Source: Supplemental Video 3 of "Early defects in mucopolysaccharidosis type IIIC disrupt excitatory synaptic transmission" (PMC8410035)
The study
The authors use mice lacking the lysosomal enzyme HGSNAT (Hgsnat-Geo, a model of MPSIIIC, in which heparan sulfate is stored in lysosomes) and examine synapses and axonal transport in hippocampal neurons, in culture and in the brain.

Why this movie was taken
It belongs to a pair testing whether supplying human HGSNAT affects vesicle movement. Hippocampal neurons from MPSIIIC embryos were given a lentivirus for HGSNAT-GFP at day 3 in culture and one for Syn1-mCherry at day 5, and filmed live at day 21 on a spinning disk confocal. Red is Syn1-mCherry, a synapsin 1 fusion marking synaptic vesicles and their precursors; the GFP channel is not shown. Single panel, no labels. Frames every 2 s for 10 min. No scale bar is printed. From the citation order this is probably the neuron without HGSNAT-GFP, but the caption does not say, so the condition is unsure.

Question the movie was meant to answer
How do Syn1-mCherry spots in the neuronal processes behave over 10 min: do they move, in what manner, and how fast?

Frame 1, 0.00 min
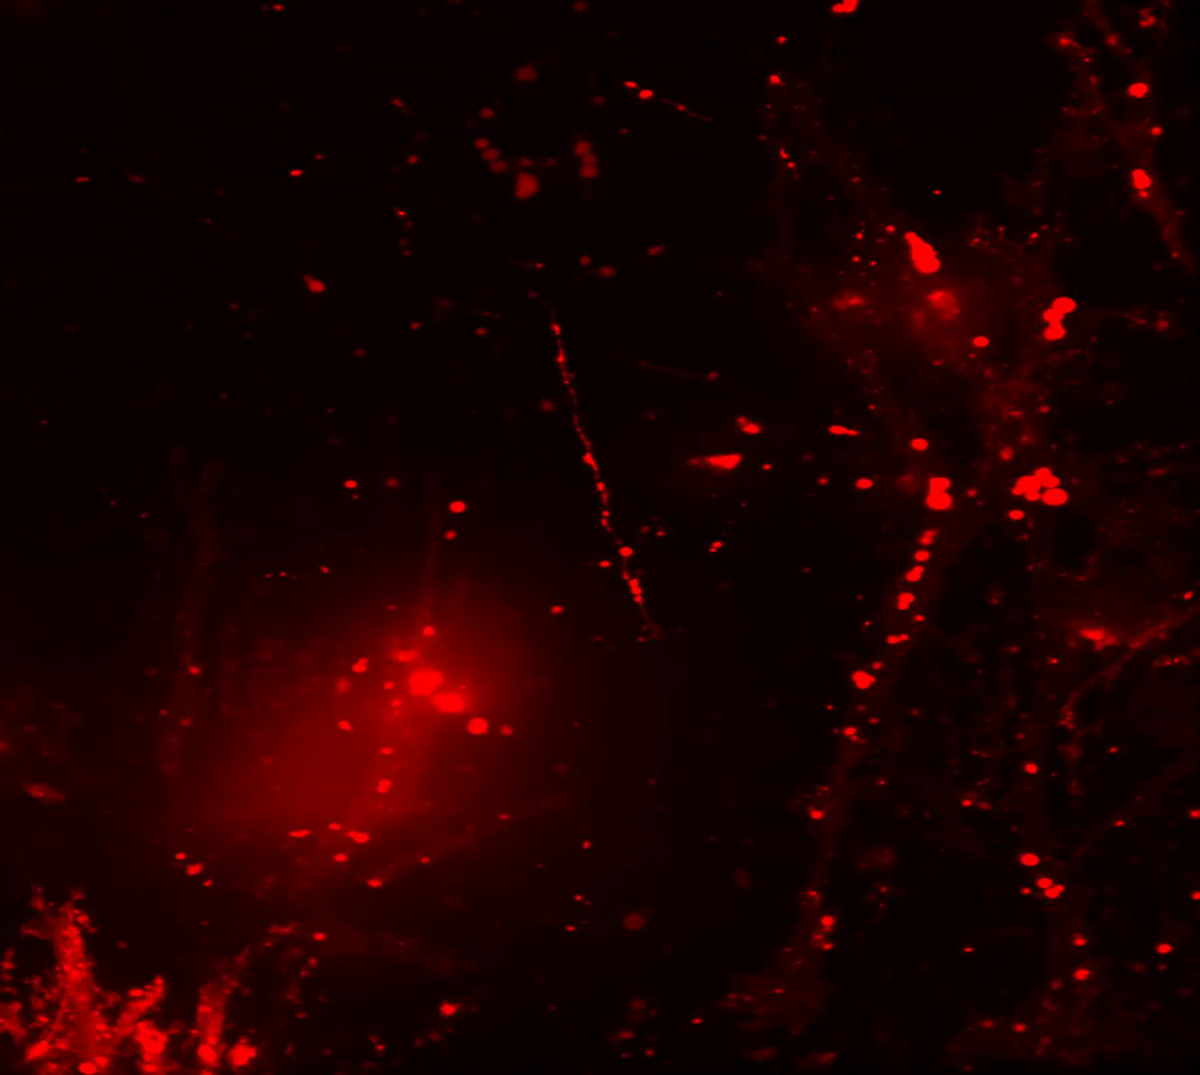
Cultured hippocampal neurons at 21 days, old enough to have formed a dense synaptic network, carry Syn1-mCherry here. Neurons make synapsin 1 in the cell body and send it down the axon, partly with vesicle precursors. In other work, kinesins such as KIF1A drive precursors outward along microtubules, dynein brings cargo back, and synapsin gathers vesicles into clusters at boutons, between which some vesicles are exchanged. These neurons lack mouse HGSNAT, so heparan sulfate is stored in their lysosomes, which could disturb this traffic; whether this cell received human HGSNAT is uncertain. The movie asks which spots are travelling cargo and which are anchored.

At the start, most of the synapsin sits in discrete clusters. One thin axon carries closely spaced small puncta, as expected of boutons and packets in transit, while larger spots line a thicker, faintly labelled process, probably boutons contacting a dendrite. A broad haze with several large spots probably marks a cell body partly out of focus, and a neighbouring arbor is heavily loaded. The largest bodies may be merged boutons, stalled vesicle material or overexpressed protein in degradative compartments, since mCherry survives in lysosomes. A single frame cannot show which spots are mobile.

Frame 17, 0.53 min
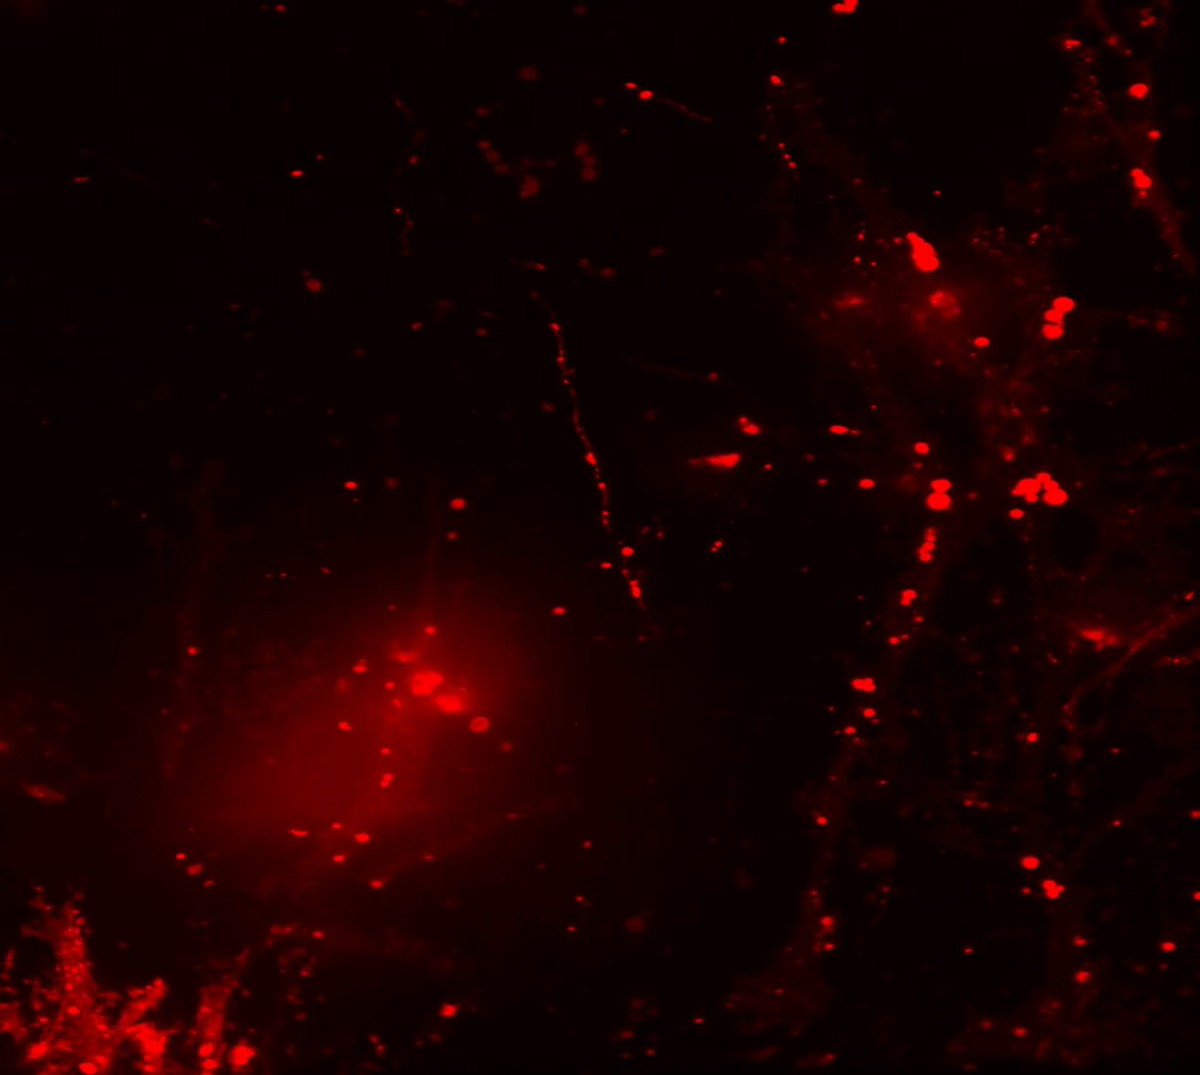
Most of the synapsin stays anchored, as expected of boutons or stalled material, but several vesicle packets and one large body move clearly. In the heavily loaded arbor a packet advances along a branch from 0.30 min onward, the same way in every frame, covering about five of its own widths in 14 s. Steady progress of this kind fits a motor pull. On the process beside the thick one, a large rounded body moves about two of its diameters along the process by 0.27 min and then parks, while its neighbours hold, so even big synapsin-rich bodies can be hauled as units.

The spot on the faint process beside the hazy cell body shifts by roughly two of its own diameters in the first 20 s, then pauses. Along the thick process, evenly spaced spots draw together, leaving a gap. Below the gap, a small spot joins a larger cluster from above and a similar one stands on its far side by 0.40 min, so a packet has probably passed the cluster. Motors on microtubules could drive these moves, although in other work vesicles shared between boutons make bouts of about 1 µm that depend on actin (PMC7578807). The thin axon's main puncta hold. Without a scale bar speed is only relative, and general dimming, probably from bleaching or focus drift, does not show synapsin loss.

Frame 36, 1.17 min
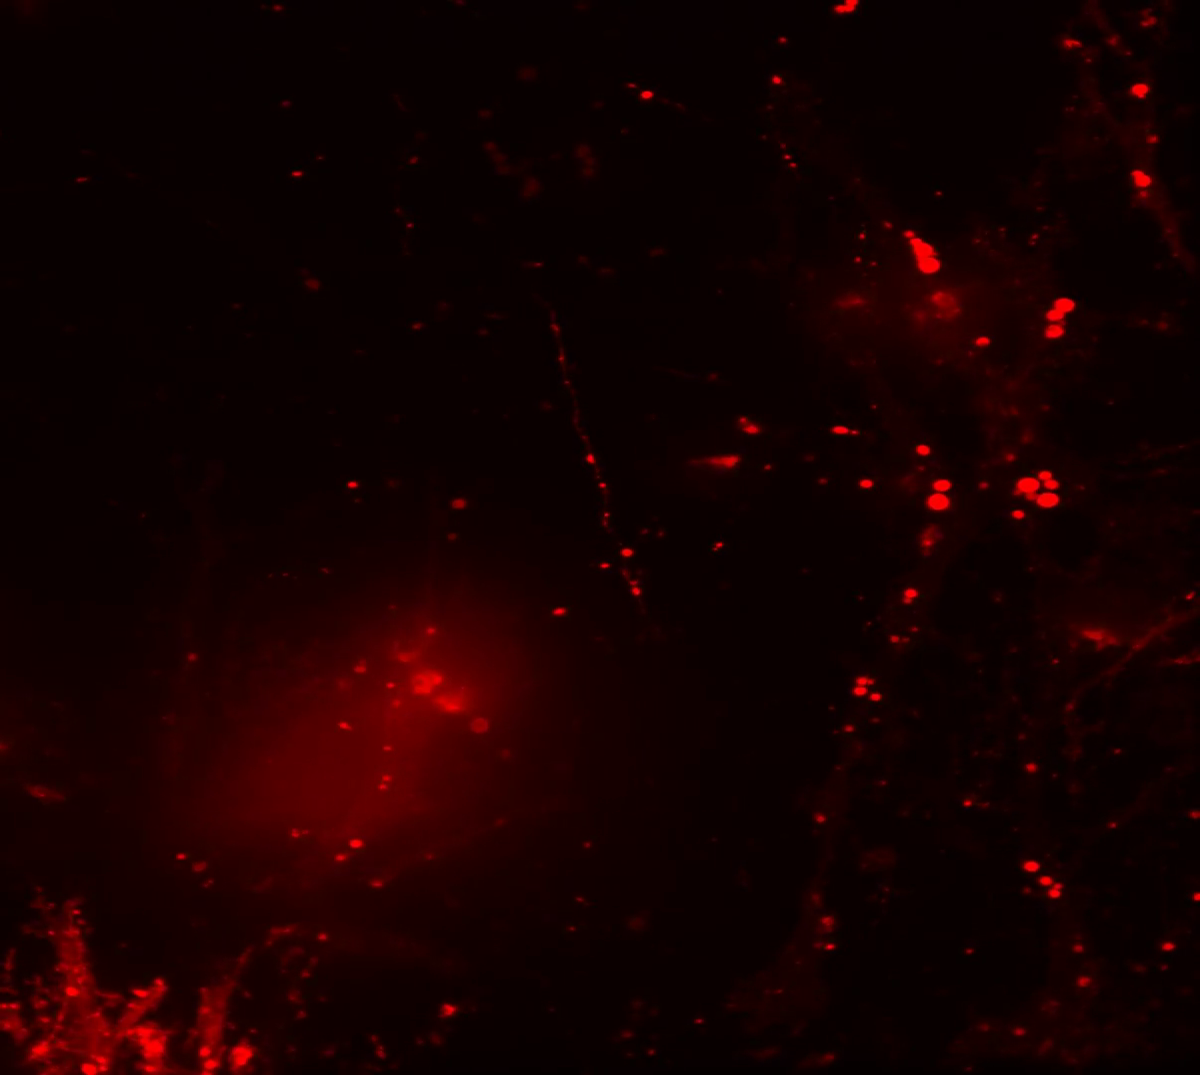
The vesicle-associated synapsin now shows reversal and the start of a real run. The large body on the process beside the thick one leaves its stop at about 0.7 min and retraces its path, reaching its starting place by 1.17 min, while its neighbours stay still. A return along the same track suggests opposing motors, or a tether that pulls the body back. The spot on the faint process also creeps back, by less than a diameter. On the thin process beneath the hazy cell body, a small packet that had hardly moved sets off at about 1.05 min and has covered about two of its widths by 1.17 min, still moving.

Under the hazy cell body, another packet slides about its own width toward its neighbour by roughly 0.9 min, then stops, while a fainter spot beside it is lost. Along the thick process, a small spot moves up beside a larger cluster, which comes to appear as three parts. The spots that had drawn together just above collapse into one blurred body and lose about half their signal, while the bright pair next to them keeps nearly all of its own; packets may have left or slid out of focus. Dimming also reveals subunits that saturation had hidden. The thin axon's main puncta hold their places, so they are probably boutons or stalled packets.

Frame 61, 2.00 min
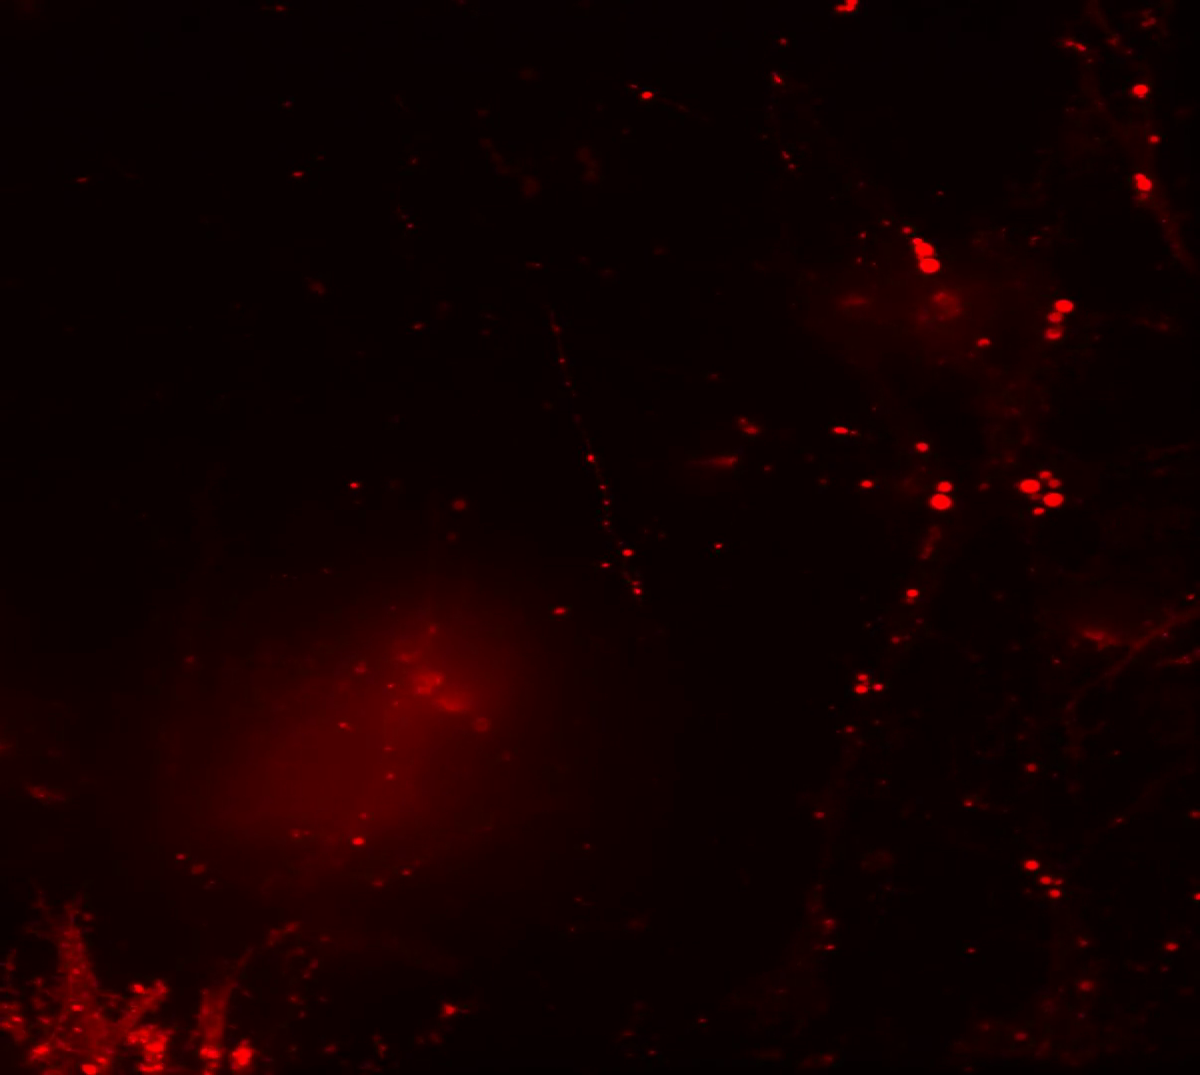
The vesicle system now shows sustained directed transport. The packet that set off beneath the hazy cell body runs on along its thin process, covering seven to eight of its own widths between 1.17 and 1.37 min and gaining pace, then is lost near a resting spot through capture, merging or defocus. A second packet appears abruptly farther along the same process at 1.67 min, creeps about a width and stays; its origin is not seen, so rapid delivery and entry into focus are both possible.

Over the cell body, a close pair stays together until about 1.60 min. One member then moves four to five of its own widths in 24 s and ends close to a larger spot, while its partner barely shifts and the neighbouring puncta hold, so this is not drift of the process. A motor probably hauls both travellers, the first several times faster than the second, whose pace is slow for uninterrupted kinesin or dynein transport and suggests drag or hidden pauses. The axon's polarity is unknown, so neither direction can be called outward or return.

In the large cluster beside the thick process, a small spot slides beneath its neighbours, consistent with local exchange. A spot near the larger one vanishes within a few seconds at about 1.9 min, through departure or defocus. The thin axon's main puncta remain anchored.

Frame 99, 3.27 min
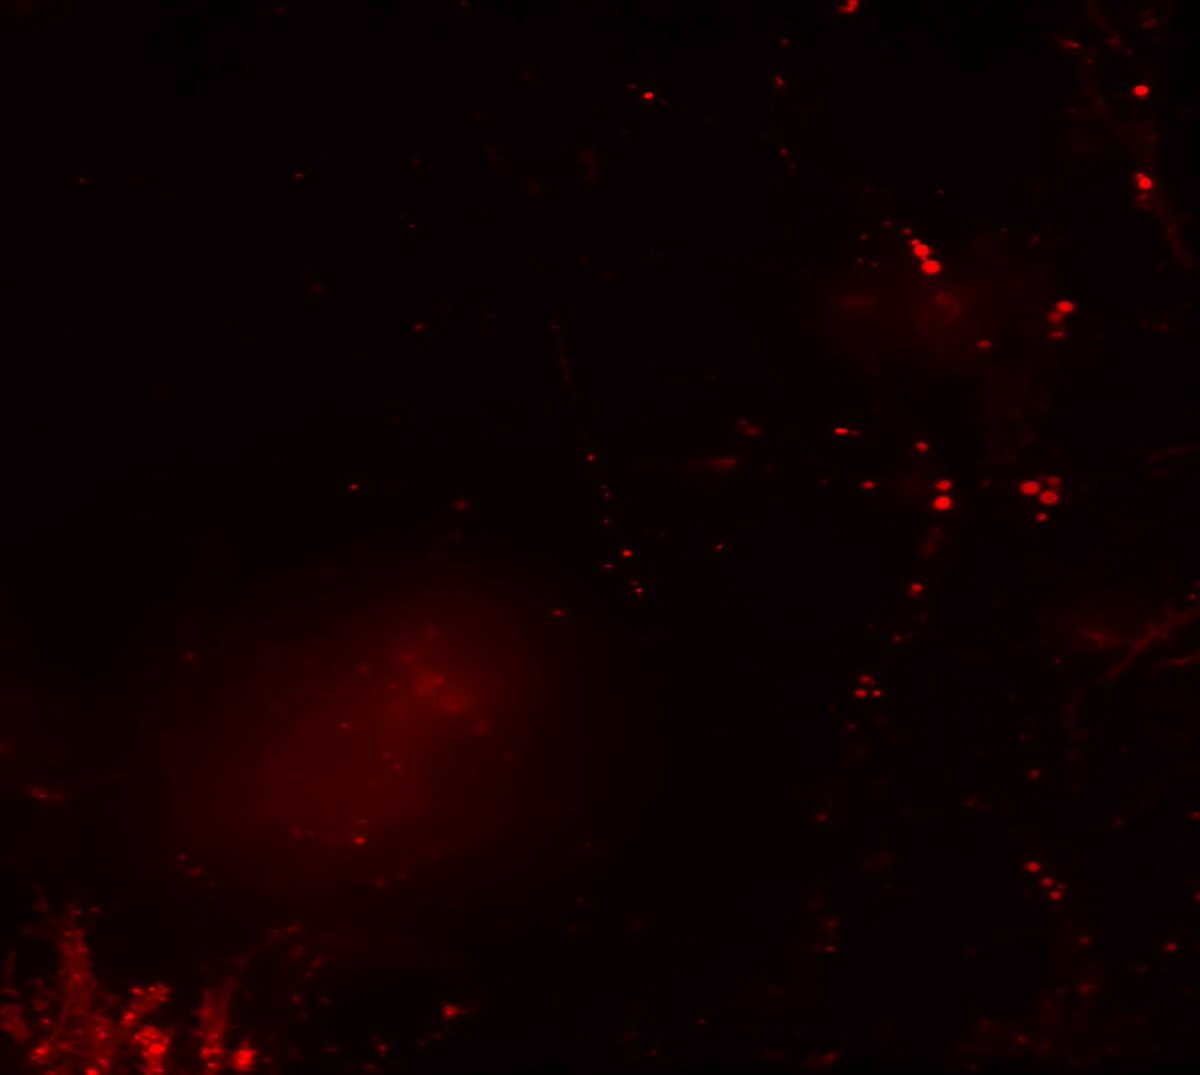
Vesicle packets keep meeting and stopping, and one hesitates back and forth. The packet that approached the larger spot over the hazy cell body comes closer until 2.30 min, steps back by more than its own width by 2.43 min, and has approached again by about 3.03 min without visibly merging or passing. Such switching fits opposing motors or a loose tether rather than permanent capture. In the same chain, one punctum closes about half the gap to the next between 2.20 and 2.43 min, and the two stay paired, still resolved, through 3.27 min; random movement could also cover so short a distance.

Along the thick process, the three-spot group closes up by about 2.63 min and reopens as a triangle by 3.07 min, while a spot above it creeps less than its own diameter. In the large cluster nearby, the lowest spot separates slightly further. This is reshuffling within clusters, not export. The thin axon's lower puncta stay anchored, but its upper ones fade to a faint streak; bleaching or defocus could hide them, so dispersal is unproven.

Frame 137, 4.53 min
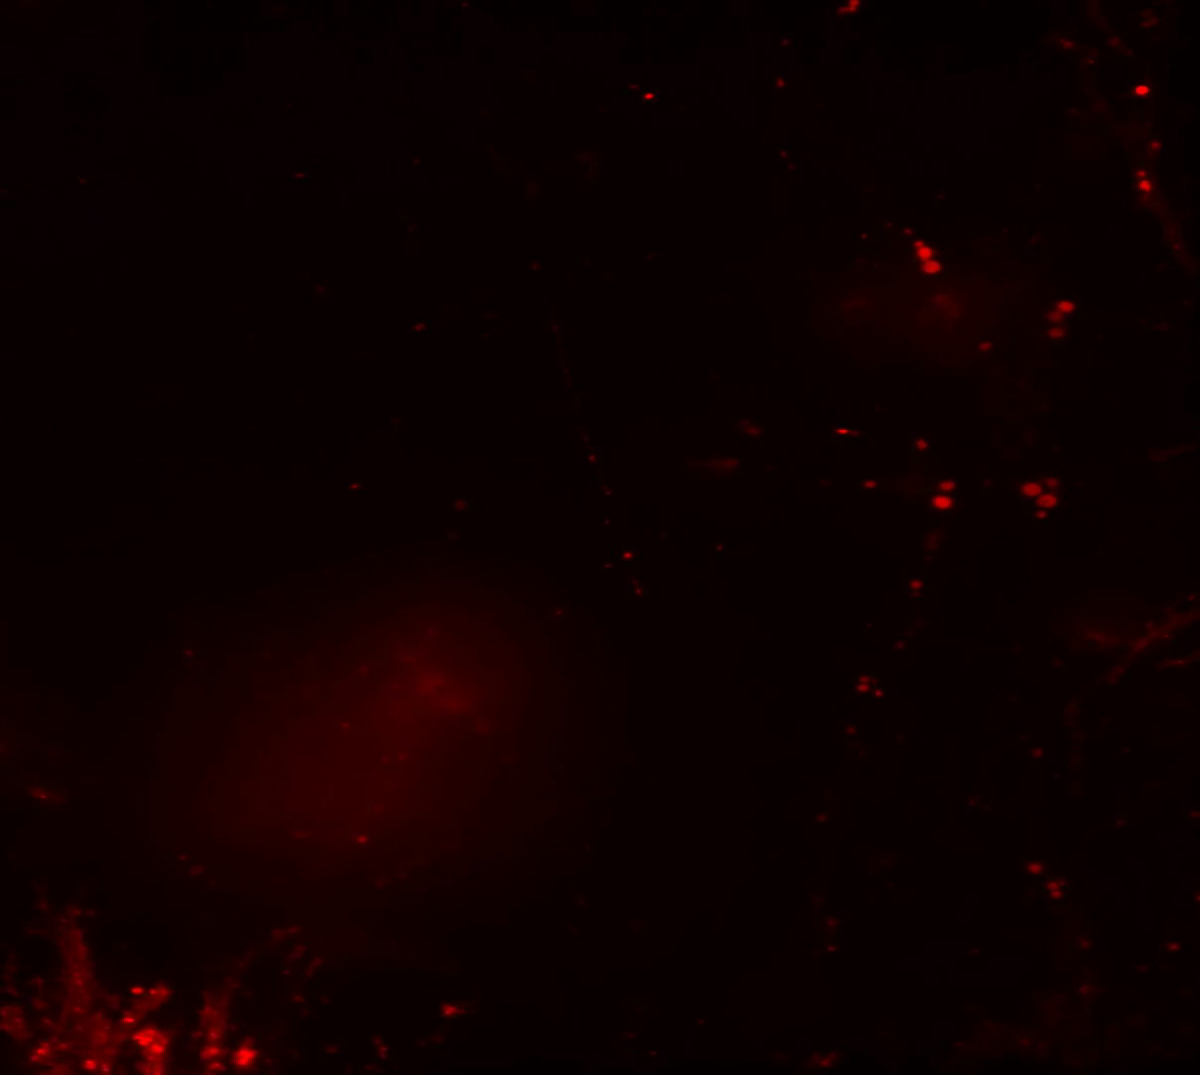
The heavily loaded arbor now carries the clearest traffic in the synapsin-bearing vesicle system, while most clusters elsewhere stay anchored. One packet travels along an arbor branch between 3.27 and 3.47 min, covering about four of its own widths in roughly 12 s, then stops near the branch tip. A second appears at about 3.8 min, crosses a similar distance in 10 s and halts by 3.97 min. Steady progress followed by abrupt arrest fits motor pulls ending in capture, and the branches themselves do not shift.

Near the thick process the moves are shorter: a solitary spot has moved roughly two of its own diameters, and the middle member of a three-spot row has left one neighbour to nestle against the other. In the triangular group, two spots draw together while the third lags. Unequal movement among neighbours argues against simple drift, although diffusion could produce such small steps. A small spot becomes distinct beside large bodies on the neighbouring process; a packet may have been shed, but refocusing could also reveal it.

Over the hazy cell body, the pair remains together, and the packet that hesitated by the larger spot is no longer resolved. Anchored puncta on the thin axon dim faster than the cell body, so one bleaching rate does not explain all of it; focus drift probably adds, and slow loss of synapsin is not excluded.

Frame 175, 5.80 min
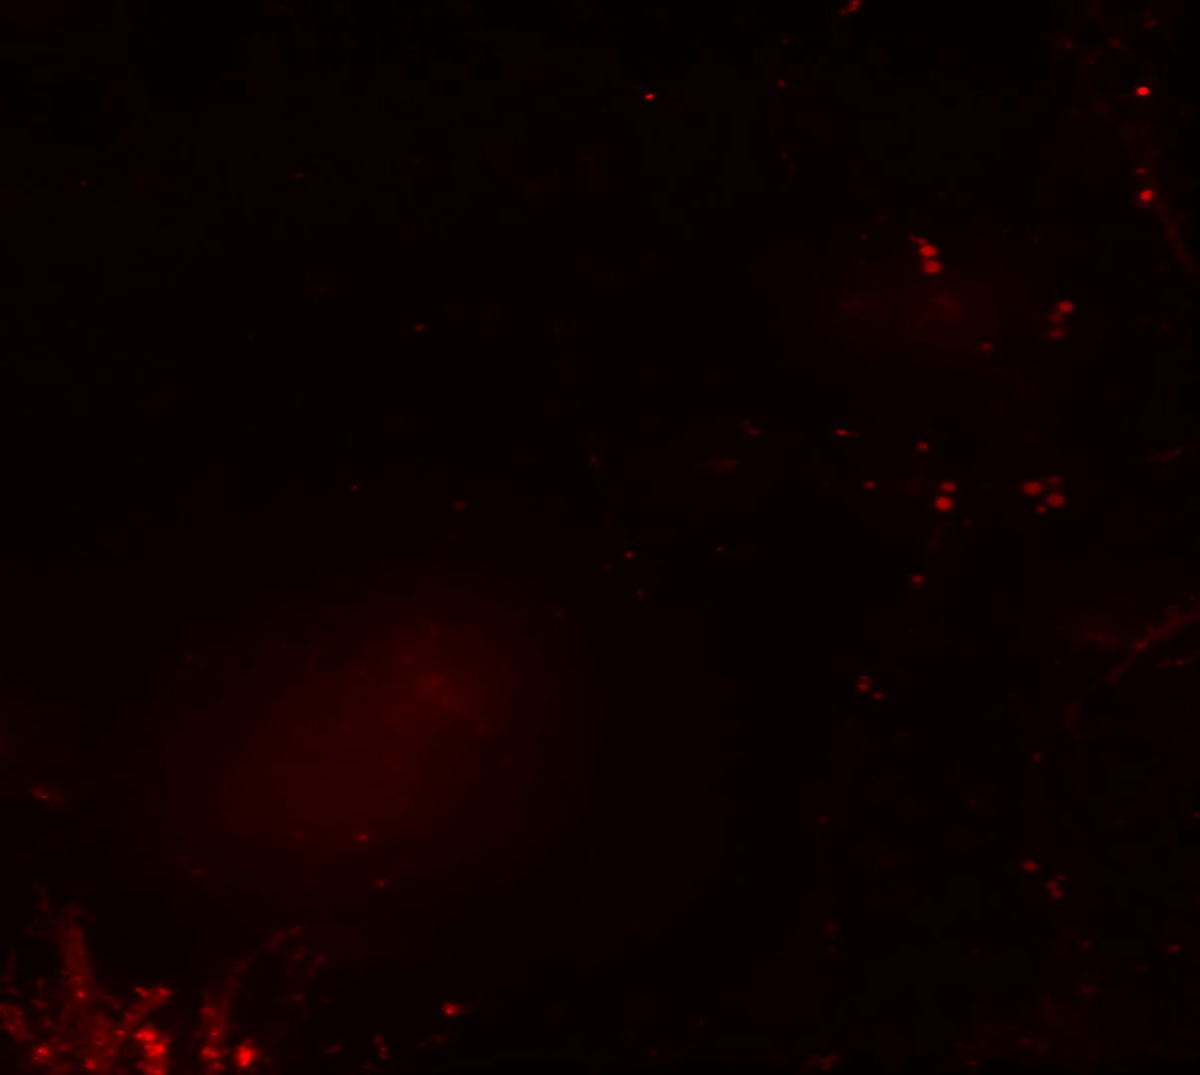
The synapsin-carrying vesicle system stays mostly anchored but sends one packet out and back. Just below the far end of the thick process, a compact packet appears at 4.60 min, moves about five of its own widths in 16 s, turns at about 4.90 min, and comes back some three widths before halting by 5.23 min. Nearby spots hold, so the packet itself reverses. Opposing motors taking over from each other would explain this, as would recoil on an elastic tether.

On the process with the brightest chain of boutons, a large cluster holds until about 5.2 min, then shifts roughly its own diameter by about 5.4 min and stops, opening a gap from the small spot beside it, which barely moves. The solitary spot near the triangular group wavers until 5.2 min, then moves about two diameters along the thick process by 5.53 min and is lost, so it was not firmly tethered. In the large cluster beside the thick process, one spot moves slightly outward while its neighbour holds.

Far from these, in the open field beyond the thin axon, a faint spot flashes up at 5.63 min and another stands well away at 5.80 min; they could be one fast packet on an axon too dim to see. The thin axon's surviving puncta keep their places as they dim. Faint puncta over the hazy cell body are also disappearing, so their loss cannot be read as departure.

